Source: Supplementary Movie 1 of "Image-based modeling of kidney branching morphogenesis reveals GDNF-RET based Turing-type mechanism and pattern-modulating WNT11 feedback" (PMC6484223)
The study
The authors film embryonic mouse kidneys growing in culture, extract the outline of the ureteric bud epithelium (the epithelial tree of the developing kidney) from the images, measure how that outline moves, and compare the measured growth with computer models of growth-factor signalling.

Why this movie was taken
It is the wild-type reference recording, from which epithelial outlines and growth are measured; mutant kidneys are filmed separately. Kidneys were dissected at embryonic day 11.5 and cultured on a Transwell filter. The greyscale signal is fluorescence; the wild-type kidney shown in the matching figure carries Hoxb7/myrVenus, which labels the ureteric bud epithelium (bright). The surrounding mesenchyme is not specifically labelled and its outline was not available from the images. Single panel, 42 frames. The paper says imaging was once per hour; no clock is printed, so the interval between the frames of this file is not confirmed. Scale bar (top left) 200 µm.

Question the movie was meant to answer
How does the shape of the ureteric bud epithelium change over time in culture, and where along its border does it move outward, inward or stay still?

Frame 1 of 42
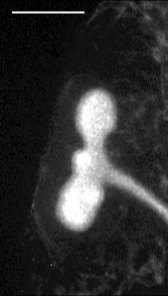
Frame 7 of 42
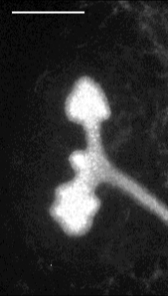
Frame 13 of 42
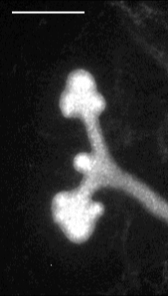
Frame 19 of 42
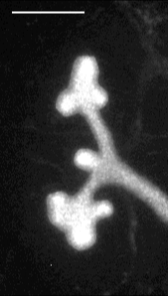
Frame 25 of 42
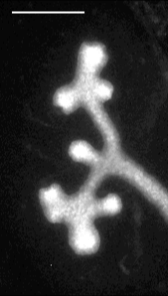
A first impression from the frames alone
A small lobe waits while its neighbours branch, then grows and forks off-axis. Seen: the lobe rounds and pinches but hardly extends until about frames 17-19. It then elongates, and late in the movie its trunk-side corner swells, so the neck joins beneath one end rather than at its middle. It is bright throughout, like the tips, even while static. Inference: it may be a competent bud kept quiet by nearby ampullae and released as they move away. A late arrival of responsive mesenchyme or a change of tilt are alternatives. Its late corner grows back toward the trunk, which suggests that open space there can support a tip.

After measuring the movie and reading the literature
A central kidney bud stalls, then grows late
In one cultured mouse kidney the small middle bud first stands out mainly because the tissue beside it draws in, and only after about 13-16 frames does it push outward, which the authors themselves describe and illustrate.

What is missing comes first. The cause of the wait cannot be tested here: there is one wild-type kidney, in 2D, with no perturbation or signalling reporter. Replication in another wild-type kidney is also unavailable, and my attempt to measure the comparable Fgf10-/- bud failed.

The wait itself is real in 1 of 1 wild-type kidney. A small bump sits on the outer side of the first fork. Measured from its own root on the trunk, its tip stays at 56-64 µm for fifteen frames and then reaches 149 µm; the fitted change is at frame 13 (11-15) at about 3.2 µm per frame. From the ureter junction the change is at frame 16 (15-17), but that anchor slides up to 72 µm away from the root as the trunk lengthens, so it exaggerates the later growth. During the wait the bump still becomes more prominent, from 18 to 45 µm above its flanking clefts, mostly because those clefts draw in. Late on, its trunk-side end widens to 72-78 µm over the neck. Two separate tips are not resolved.

Release by departing neighbours is not established. The upper neighbour is already 117 µm away at frame 10 and the gap narrows while the bud grows. Distance to the lower neighbour does track bud speed (0.92), but includes the bud's own motion. Epithelium elsewhere also barely gains area over frames 4-13 and resumes at frame 14 (12-16), so the wait overlaps a tree-wide lull, although the top tip keeps extending through it.

In other movies, FGS has no third lobe. In Fgf10-/- the bud nearest the ureter rounds and pinches before extending, by eye; this withdraws my earlier statement that none waits.

The paper reports the main finding outright: the central bud emerges mainly through shrinkage of surrounding epithelium and only later through outgrowth, with a dedicated close-up in Supplementary Figure 6. Supplementary Figures 4 and 5 agree, Fig. 3e uses the quiet bud against non-Turing models, and the simulated dome activates late. The lopsided late shape is drawn in Figs. 2a and 3d but not discussed. Tip avoidance (PMC4448276) and third or lateral branches in explants (PMC3219680) are known.

Verdict: a correct observation that the authors already use as evidence. Only the start time, and its overlap with the tree-wide lull, is added. Removing one ampulla, or filming several wild-type kidneys in 3D, would separate local release from a tree-wide restart.

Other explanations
1. Release as neighbouring ampullae move away (first reader). For: distance to the lower neighbour rises 61 to 89 µm over f4-16 and tracks lobe speed (Spearman 0.92). Against: distance to the upper neighbour is already 117 µm at f10, 3-6 frames before onset, does not track speed (0.05), and narrows while the lobe grows. The 0.92 is confounded: the lobe's own motion enters it, both are smooth trends, the speed used the ureter-junction anchor, n = 1. About 0.2.
2. Tree-wide restart of growth. For: rest-of-tree break f14 (12-16) overlaps the lobe break on both anchors (11-15 and 15-17); growth rates correlate 0.69. Against: the top tip keeps extending during the lull, and projected area can stay flat while tissue is redistributed. About 0.3, possibly additive.
3. Late local mesenchyme or ligand: unlabelled, untestable here. About 0.05.
4. Vertical growth, tilt or flattening: one 2D movie, cannot be excluded. About 0.05 for the lobe itself.
5. Segmentation artefact: unlikely; visible by eye, same break at three thresholds, same in the authors' outlines.
Late corner: unequal bifurcation most likely (0.7); growth toward open space is untested.

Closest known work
PMC6484223 (source, opened): the nearest; same kidney, same bud, same two-phase sequence. Left as new: only a break frame, distances to neighbours, the overlap with a tree-wide lull, and a comment on the lopsided late shape.
PMC4448276 (opened, passages): cultured ureteric tips avoid one another and slow as they approach, with BMP7 as repellent. Same idea as inhibition by neighbours; no held-back central bud in the passages read.
PMC3219680 (opened, passages): eight cultured E11.5 kidneys per genotype; in wild type 29% trifid and 14% lateral branches at 24 h, so a third or lateral branch is ordinary. No onset timing in the passages read.
PMC4760680 (opened, passages): tips bifurcate, sometimes trifurcate; rare lateral branching; E11.5 T-stage tips very heterogeneous. No delayed central bud in the passages read.
PMC4299504 (opened, passages): node retraction after about 5 days; a different process.

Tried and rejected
Ureter junction as sole anchor: inflates late lobe growth by trunk elongation; replaced by the skeleton root. Intensity threshold 165 could not isolate the lobe before f24. Cleft-chord height is inflated by inward clefts and jumps after f27. Vertical-ray gaps cross the lobe's own cleft. The lower-right bud comparison picked up the ureter edge and is invalid; one top-reach value (f3, 326 µm) in the same run is a background blob. The Fgf10-/- bud measurement used the wrong branch point, and areas after f27 are fragments. Duplicate or spliced frames: consecutive differences 4.9-7.6, none zero. Clipping at 255 throughout, so no brightness claim beyond 'tip-like'.

